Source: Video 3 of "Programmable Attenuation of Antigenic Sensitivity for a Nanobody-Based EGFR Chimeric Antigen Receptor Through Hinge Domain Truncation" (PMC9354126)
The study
The authors build chimeric antigen receptors (CARs) that recognise human EGFR through a camelid single-domain antibody, put them into human T cells with a lentivirus, and test how the cells respond to target cells with different amounts of EGFR.

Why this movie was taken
It is one of a series in which EGFR CAR-T cells from blood donors are placed in low-density co-culture with different tumour lines. Here the targets are MCF7 breast tumour cells, which have low EGFR. Red is nuclear mKate2 in the MCF7 cells; green is the fluorescent marker (EGFP) co-expressed with the CAR, so T cells without the CAR are not green. Both are overlaid on transmitted light. Single panel, one field of a 96-well plate in an IncuCyte live-cell imager, one image every 2 h for 7 days; clock at lower right. Field 1.04 x 0.78 mm, scale bar 400 µm. The CAR is probably sdAb021-BBz, and the effector-to-target ratio is not given for this movie.

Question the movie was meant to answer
How do the numbers and behaviour of target cells and CAR-T cells change over time when the target has low EGFR?

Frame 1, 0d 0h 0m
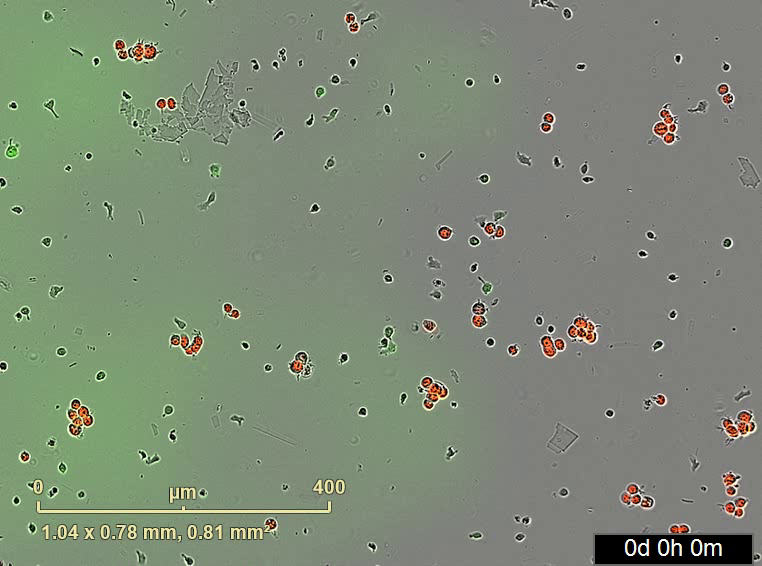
Two human cell populations have just been put together: MCF7 breast tumour cells, tracked by nuclear mKate2, and donor T cells, of which those expressing the CAR should also carry EGFP. The CAR's camelid single-domain antibody binds EGFR on the target. Enough engaged receptors signal through CD3ζ and, if this is the BBz construct, 4-1BB. In other CAR systems this triggers perforin and granzyme release, cytokine secretion and T-cell division. That response depends on antigen density, so low-EGFR MCF7 cells test whether sparse antigen is enough to drive killing and expansion, or whether the tumour outgrows the T cells.

At the start neither outcome is under way. The MCF7 cells are rounded and unspread, as expected soon after plating, and sit mostly in pairs and clumps of up to about seven, probably held by the E-cadherin junctions typical of this line. The much smaller T cells are scattered, mostly single. A few are elongated or tailed, suggesting crawling, but one frame cannot show movement. Only a handful are clearly EGFP-positive; the others may lack the CAR or express it dimly, and the diffuse marker-channel haze across one side is background that could hide weak cells. A few T cells lie beside tumour clumps, but proximity alone does not show recognition.

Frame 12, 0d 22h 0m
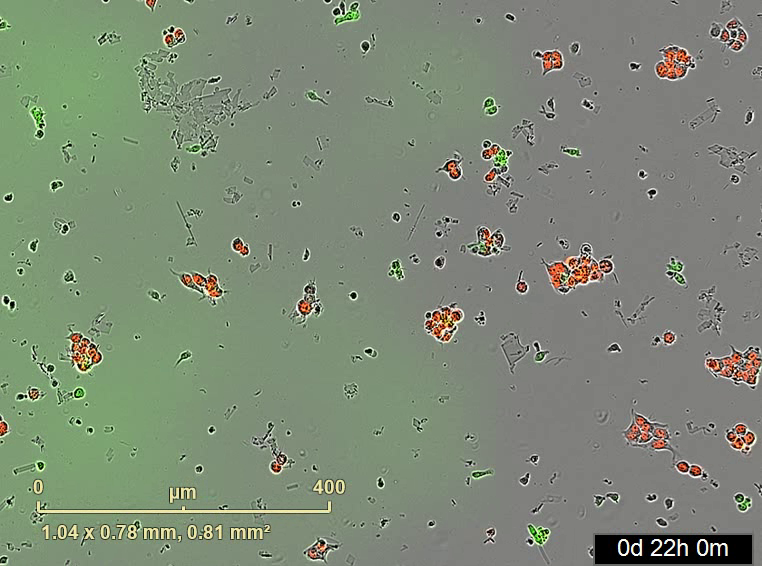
Over this first day the MCF7 cells establish themselves on the plastic and begin to grow, while the CAR-T cells become active. The tumour clumps tighten by about 12 h, and then several flatten at their margins and extend pointed protrusions. Integrin adhesion and actin-driven spreading probably underlie this. Two neighbouring clumps join by 18 h, making one larger island. The total mKate2 area rises by about 40%, which merging cannot explain, so spreading and some tumour division probably both contribute.

EGFP-positive T cells become more conspicuous, and many look larger or elongated. One site holds a single positive cell at 8 h, a pair from 12 h, and a small cluster by 22 h. This fits early activation and division, although recruitment is possible at 2 h sampling. Positive cells also sit against some tumour clumps from about 8 h, which may bring CAR engagement. The early activation itself need not come from EGFR: in the companion movie with Raji lymphoma cells, which as B cells should lack EGFR, EGFP-positive cells also enlarge and begin to pair. Activation carried over from making the CAR-T cells could do this.

Contacted clumps still retain mKate2 nuclei, so widespread killing is not yet evident.

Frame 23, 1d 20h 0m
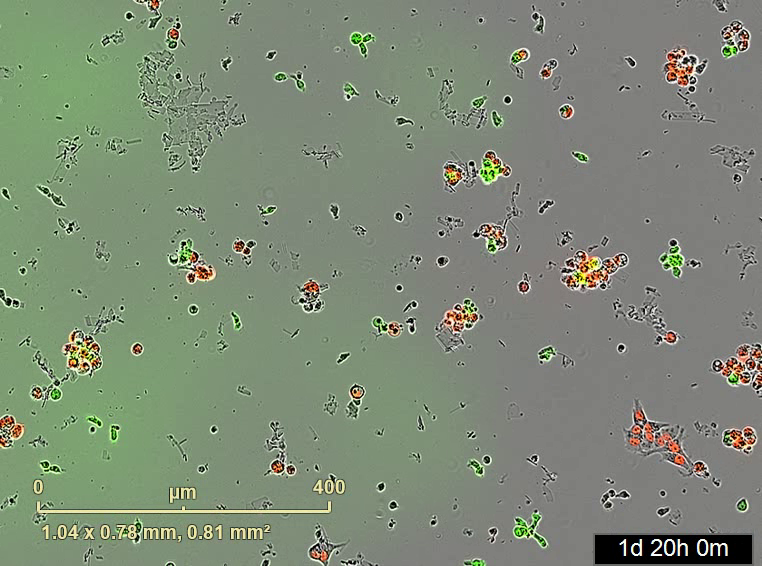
The CAR-T cells now engage the MCF7 clumps widely, and the tumour cells are losing their hold on the plastic. The mKate2 area, which grew over the first day, levels off from about 1d 2h, so tumour growth stalls. EGFP-positive cells build up on the large merged island, first at its edge by about 1d 12h, then overlapping many mKate2 nuclei by 1d 20h as its flattened margin withdraws. A spiky, spread group of a few cells stays attached until 1d 16h, then is rounded with EGFP signal over it by 1d 18h. Another small clump, contacted around 1d 6h, breaks into scattered round cells.

Smooth mKate2-filled balloons appear beside contacted clumps, at 1d 14h and again at 1d 18h, and are gone within a frame. This fits CAR-triggered perforin injury, in which a tumour cell swells and then ruptures; such balloons recur in the companion SKOV3 movie but were not found with Raji lymphoma cells. Many mKate2 nuclei persist, so most cells are not yet lost. One island with no EGFP-positive contact remains flat and absorbs a neighbouring pair, arguing against a general culture failure.

A free EGFP-positive cluster grows from about three or four cells to about seven, probably by division, with recruitment still possible. Free clusters also grow beside Raji cells, so this growth alone is not a response to EGFR, but the attack on contacted MCF7 clumps suggests that low EGFR can provoke one.

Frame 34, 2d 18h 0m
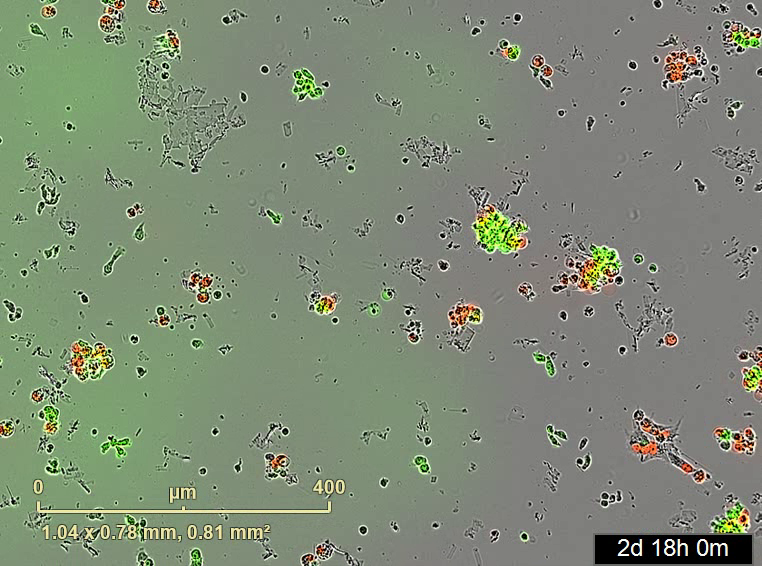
The CAR-T cells now concentrate into multicellular assemblies on their MCF7 targets, both by growing in number and by pooling. An EGFP-rich tumour clump enlarges through 2d 4h, then by 2d 8h has joined a neighbouring clump, and the T-cell mass keeps thickening over the mKate2 nuclei. The free cluster near the large island hardly grows, then by 2d 18h is gone from its place as EGFP signal expands on that island's facing side, so it has probably been recruited. Another free cluster grows from about three cells to seven or so, favouring division, perhaps sustained by 4-1BB signalling.

Around the large island, more mKate2-filled balloons come and go amid a diffuse halo. This fits lytic swelling and leakage of nuclear contents after perforin injury; single out-of-focus cells could look similar, but no such balloons were found in the companion Raji movie, where tumour cells thrive. The remaining flat island partly retracts and rounds from about 2d 2h with no EGFP-positive contact, so rounding alone does not prove CAR attack. At 2d 18h a small EGFP-positive cell lies on that island for the first time. Many mKate2 nuclei persist, so clearance is incomplete.

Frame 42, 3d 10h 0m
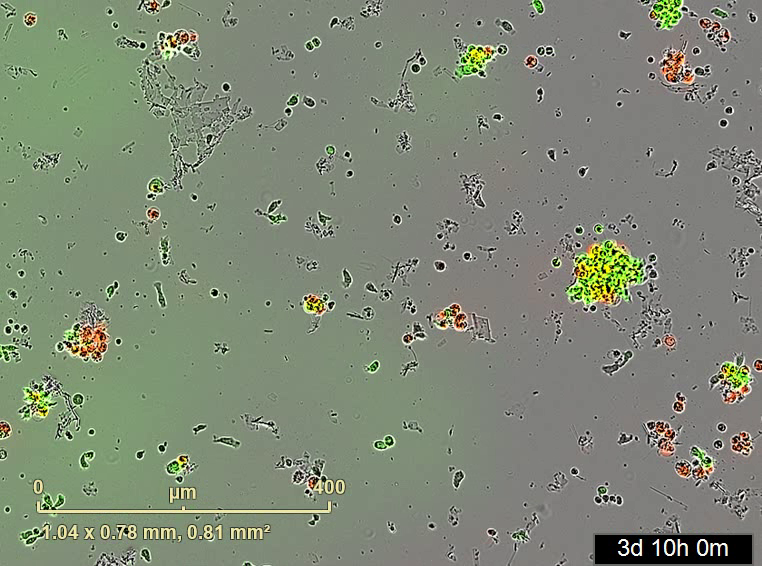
The CAR-T response now consolidates into one large T cell–tumour aggregate, and assembly by fusion outpaces anything division could do. One of the two EGFP-rich masses shifts about 100 µm as a unit by 2d 20h, so it is barely anchored; by 2d 22h it is gone and its neighbour has widened from about 64 to 83 µm, which is what the combined volume of the two predicts. Activated T cells adhere to one another through LFA-1 and ICAM-1 (PMC6143661), which may hold it together. EGFP and mKate2 overlap throughout it to 3d 10h, so many tumour nuclei persist or are hidden.

The free cluster near the top disappears by 3d 4h, and by 3d 8h a similar cluster sits on a small tumour pair, suggesting recruitment.

The last spread MCF7 island collapses into round cells between 3d 0h and 3d 4h, after CAR-T contact. An EGFP-positive cell has stayed at one spot on it since 2d 18h, and another touches its trailing cell at 3d 0h. Some 8 h of contact before collapse fits CAR-triggered injury, though cytokines or poor adhesion could contribute. A lone tumour cell that has never spread or divided swells, sheds a diffuse mKate2 halo around 3d 0h and is dimmer afterwards, so it has probably lost nuclear contents. On the left, a tumour clump loses most EGFP signal yet keeps its nuclei, so engagement is not always followed by rapid clearance.

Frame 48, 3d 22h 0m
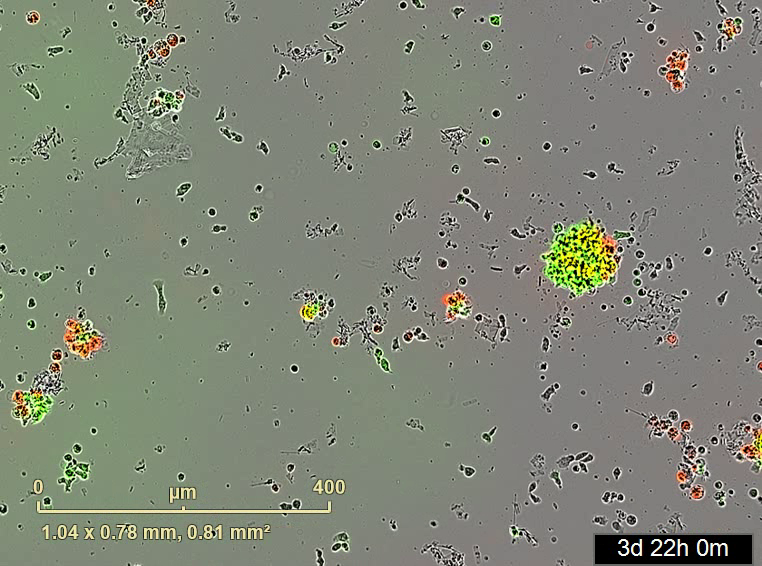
The CAR-T cells now hold their main tumour aggregate together as a compact ball while attacking smaller MCF7 clumps elsewhere. The ball changes outline repeatedly but is rounder by 3d 22h and widens from about 94 to 102 µm. T–T adhesion and actomyosin contraction probably tighten it. EGFP and mKate2 still overlap, so tumour cells or their remains persist.

Two EGFP-rich clusters near the top jump by 100 µm or more between frames, meet at 3d 16h, then both vanish by 3d 18h. Their combined volume would account for the ball's growth, so they may have joined it, but they could equally have left the field. Such jumps suggest passive drift of unanchored clusters, so the earlier "recruitment" need not have been directed migration.

A small central clump, with EGFP-positive cells on it for much of the time since the second day, gives further evidence of attack: it compacts by 3d 18h, and at 3d 22h mKate2 bulges from its rim as a smooth balloon while neighbouring cells stay sharp. This fits lytic swelling of one cell, as in the earlier balloons, though a cell lifted out of focus could contribute.

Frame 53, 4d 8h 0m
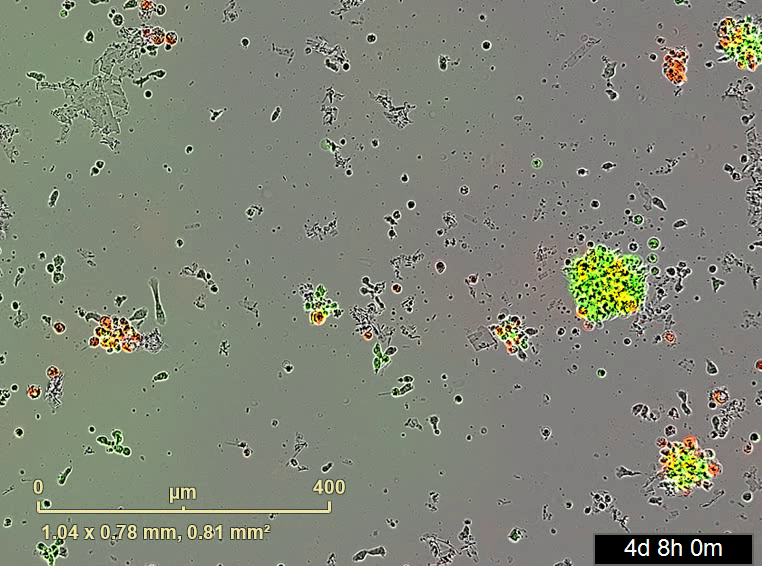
The CAR-T response is now dominated by mobile T cell–tumour aggregates that pick up loose tumour cells. An EGFP-rich aggregate enters from the right edge, fully in view by 4d 4h, and meets a chain of detached, round MCF7 cells. By 4d 8h it is compact with mKate2-positive cells around its rim, and fewer lie free beside it, so it has probably captured some. Another appears over a small tumour clump at the upper right between 4d 6h and 4d 8h, too abruptly for local division. An EGFP-rich left-hand aggregate leaves by 4d 4h, so EGFP area here partly reflects traffic, not just expansion.

The main ball grows slowly, from about 102 to 108 µm. Its mKate2-rich edge patches change position between frames, suggesting rolling or internal rearrangement, and round EGFP-positive cells around it may be joining or leaving.

The central clump no longer shows its balloon and keeps several sharp mKate2-positive cells, so at most one of its cells was lost that way. Tumour clearance remains incomplete.

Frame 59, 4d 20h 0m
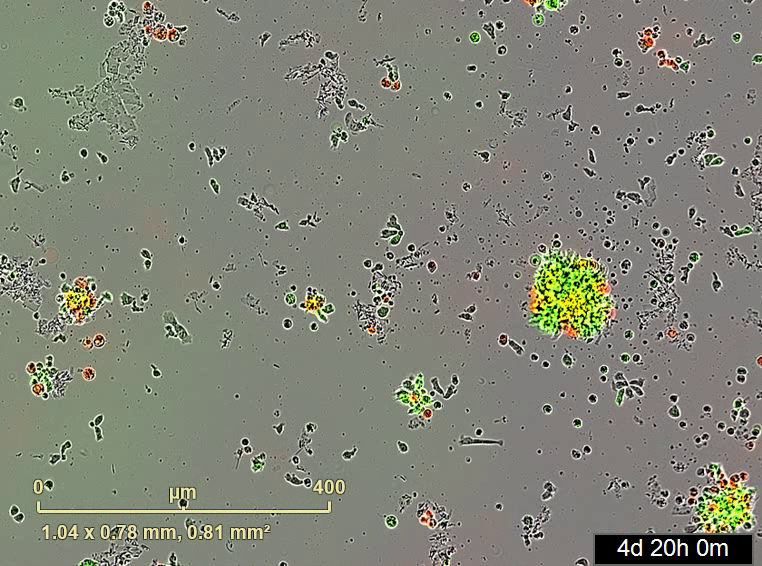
The CAR-T cells now appear in greater numbers outside their aggregates as well as within them. From about 4d 14h, round and elongated T cells, many weakly EGFP-positive, accumulate between the main ball and the lower-right aggregate. CAR-driven division followed by release from the clusters would explain this, though drift could contribute. The ball itself widens steadily from about 108 to nearly 120 µm with no visible merger, so it probably retains some of its output, or gathers single cells, while shedding others. Its rim bristles with narrow cells, probably polarised T cells, while mKate2-positive cells bulge from changing places on its edge; tumour cells therefore still persist there.

A small EGFP-rich cluster that stayed nearly in place until 4d 16h is larger and contains mKate2 by 4d 18h, suggesting it captured or merged with tumour cells. The left-hand clump, poor in EGFP at 4d 8h, appears EGFP-rich at 4d 20h, so T cells may have re-engaged it, although its excursion to the field edge makes identity uncertain.

At upper right, EGFP-rich aggregates join a tumour clump, then disappear by 4d 20h, leaving scattered mKate2-positive cells. That abrupt loss looks like traffic, not killing.

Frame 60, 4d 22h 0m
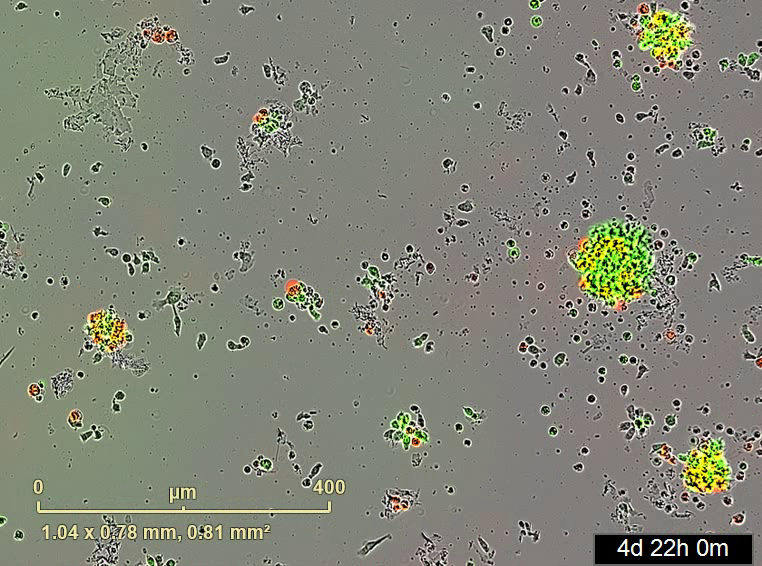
The T cell–tumour aggregates are being carried around and tightened faster than T cells could divide. The main ball moves about 75 µm, coming to rest against debris that has stayed put, so the aggregate itself moved rather than the whole field. Its size hardly changes and mKate2 patches remain on its edge, so clearance is still incomplete. The lower-right and left-hand aggregates also shift and become more compact; loose mKate2-positive cells beside the left one are gone, probably incorporated. T–T and T–tumour adhesion with actomyosin contraction could round them up.

At upper right, an EGFP-rich aggregate is back where small mKate2-positive groups sat. The one cut by the top edge at 4d 20h is the likely source, which supports traffic rather than killing.

In the small central cluster, one mKate2-positive cell looks swollen and diffuse beside EGFP-positive cells. Lytic injury would fit, but defocus could mimic it. Below the ball, mostly EGFP-poor T cells form a rosette around EGFP-positive cells, probably by adhesion.

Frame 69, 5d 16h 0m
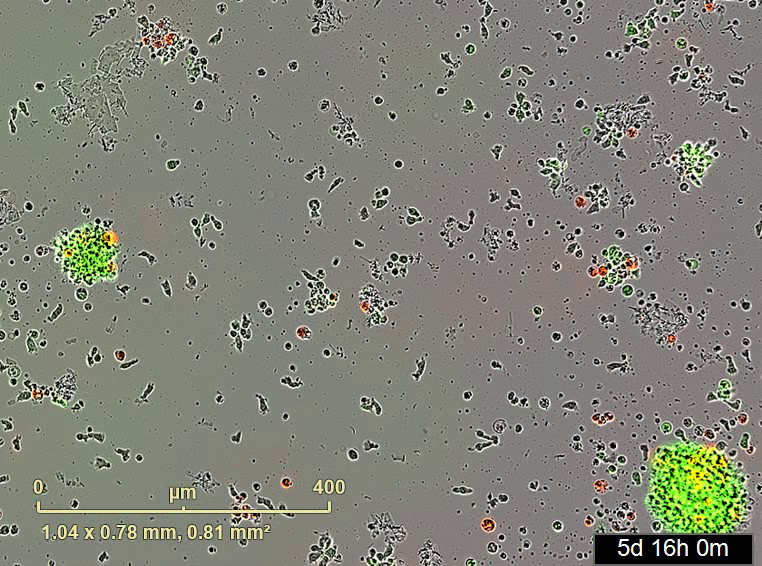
The CAR-T cells now expand and merge into a larger mass in which EGFP increasingly dominates mKate2. The main ball widens from about 118 to 125 µm between 5d 0h and 5d 8h, roughly a fifth more volume, without a visible merger, which fits CAR-driven division plus capture of single cells. It looks stretched and two-lobed at 5d 6h, so an unseen small union is possible. It then slides to the lower edge by 5d 10h. The lower-right aggregate touches a small mixed clump at 5d 4h and is rounder and larger by 5d 10h, so it probably absorbed it. By 5d 16h a single ball about 140 µm across stands in its place, roughly the combined volume of the two, so they probably fused.

Outside, T cells become more numerous and form new small rosettes; one joins round mKate2-positive cells by 5d 16h. Few tumour cells remain exposed, and none spread, but killing, burial and export cannot be separated.

A compact mKate2-positive cell persists beside the central cluster, weakening the lysis suggestion made there at 4d 22h. The EGFP-rich aggregate now at left may be a returning or new arrival.

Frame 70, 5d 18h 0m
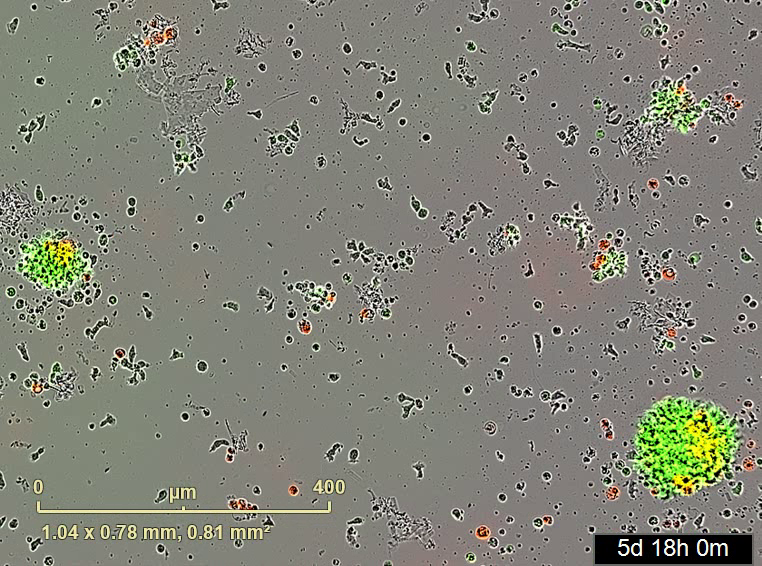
The CAR-T cells now hold the probable fusion product as one coherent spheroid. It has moved about 60 µm clear of the lower edge and is nearly circular, roughly 140 µm across with no seam, which supports my fusion reading. Its mKate2-rich region now forms a band along one side and a patch at the rim, so tumour material is probably kept in patches while the ball rolls or its cells rearrange. Its size has barely changed, so there is no clear expansion in these 2 h.

At upper right, separate EGFP-rich clusters have gone and a larger one containing mKate2 lies against the debris, probably through collision and adhesion. A sheet of debris at upper left has shifted by about 130 µm, showing that passive drift can bring such clusters together.

Smaller contacts continue: an EGFP-positive cell now sits beside the mKate2-positive cell on the stationary debris mat. Several round tumour cells persist without obvious T-cell contact, so clearance remains incomplete.

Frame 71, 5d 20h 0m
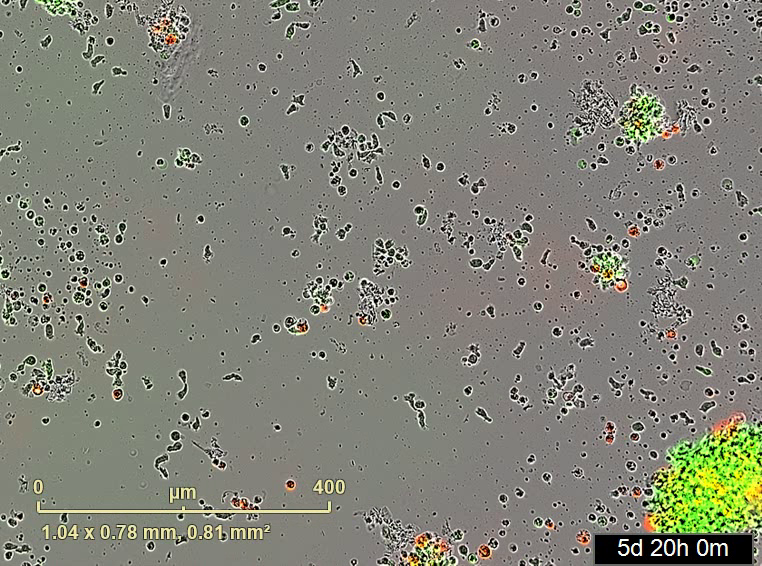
The T cell–tumour aggregates keep pooling, and the largest mass now grows far faster than T cells can divide. In one interval the smooth 140 µm spheroid at lower right gives way to a larger, lobed mass at least 160 µm across that runs out of the field. EGFP and mKate2 are mixed through it, with mKate2-positive cells bulging from its rim. The spheroid has probably fused with an aggregate from outside, and the lobed outline fits a union not yet rounded by adhesion and contraction; replacement by another aggregate cannot be excluded.

The left-hand aggregate is gone, but many single T cells and a few mKate2-positive cells remain around its former site, so its loosely associated cells did not travel with it. Its loss is probably transport, not death. At upper right, the EGFP-rich cluster has compacted into a ball, while a mixed, mKate2-rich aggregate appears at the lower edge. Tumour cells persist in both settings, so clearance remains incomplete.

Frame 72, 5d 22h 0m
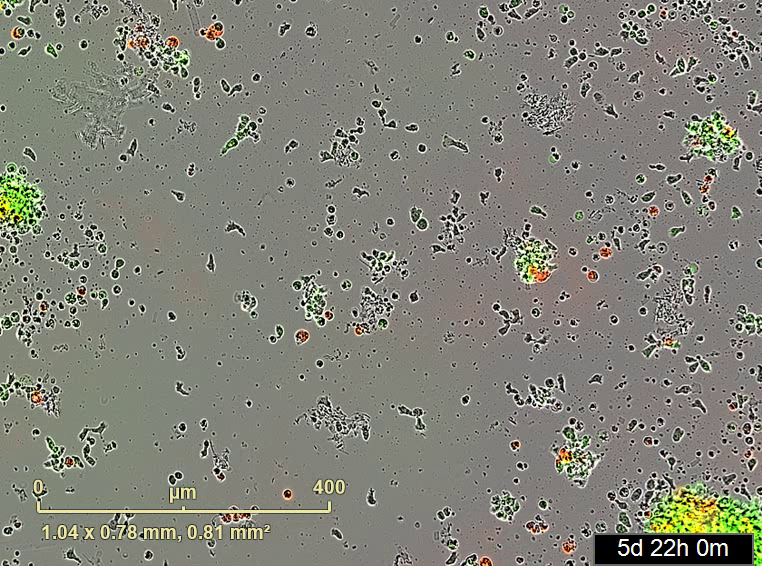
The CAR-T cells are making fresh small contacts with tumour cells or their remains while their larger aggregates keep drifting. On the debris mat that has stayed in place, several elongated T cells, some EGFP-positive, now converge on the lone mKate2-positive cell that had little company 2 h ago. This suggests active crawling and adhesion, although T cells here also form small star-shaped groups without an obvious target. That cell has kept one place since the first hours without spreading or dividing, and has been dimmer since its mKate2 halo at about 3d, so it may be an inert remnant rather than a live target, and its persistence cannot show resistance to killing.

The large mass has slid about 90 µm toward the lower edge, with an mKate2-rich area on its exposed top. Too little is visible to judge growth or confirm fusion, but larger T cells now crowd its shoulder, either joining it or being shed.

Two smaller EGFP-rich clusters shift about 100 µm in opposite directions, so this is not whole-field movement. A mixed cluster appears above the lower edge as another disappears there, and an EGFP-rich aggregate re-enters at left; traffic explains both better than division.

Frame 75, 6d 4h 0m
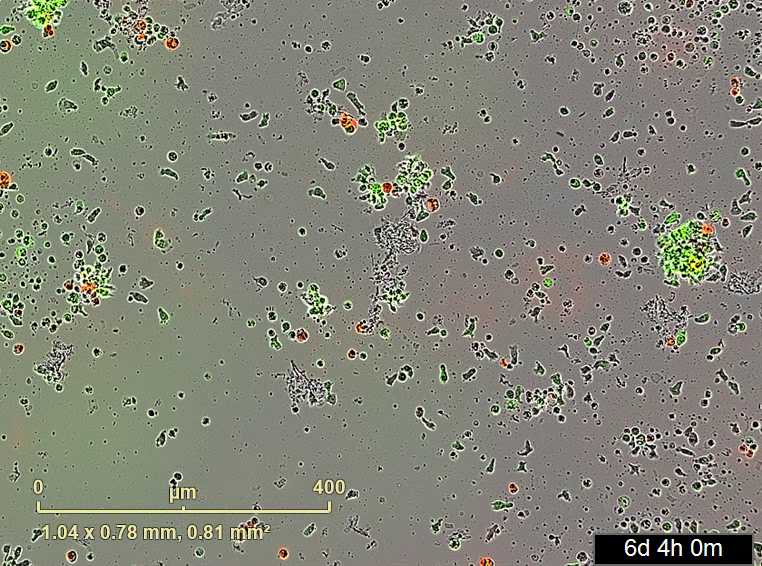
The CAR-T cells stay in contact with individual tumour cells or remnants while their large aggregates drift away. On the stationary debris mat, most T cells have left the lone mKate2-positive cell by 6d 0h, but an elongated EGFP-positive cell touches it then and at 6d 2h, and a shorter, thicker one at 6d 4h. If it is one cell throughout, it held on for about 4 h; adhesion to the cell or to the debris, with or without CAR binding, could anchor it. The contacted cell may already be dead, so its retained mKate2 says nothing about a lethal hit.

The big mass slides out below by 6d 4h, probably exported rather than lost. The ball now at right is about 90 µm across, larger than the cluster that left the centre or the one that left at right. The two together would make only about 75 µm, so if they fused, which is unseen, it probably gathered other cells too.

Several EGFP-positive rosettes gather around mKate2-positive cells above the central debris between 6d 2h and 6d 4h, too fast for division alone. Polarised single T cells remain widespread, and round mKate2-positive cells persist, none spread.

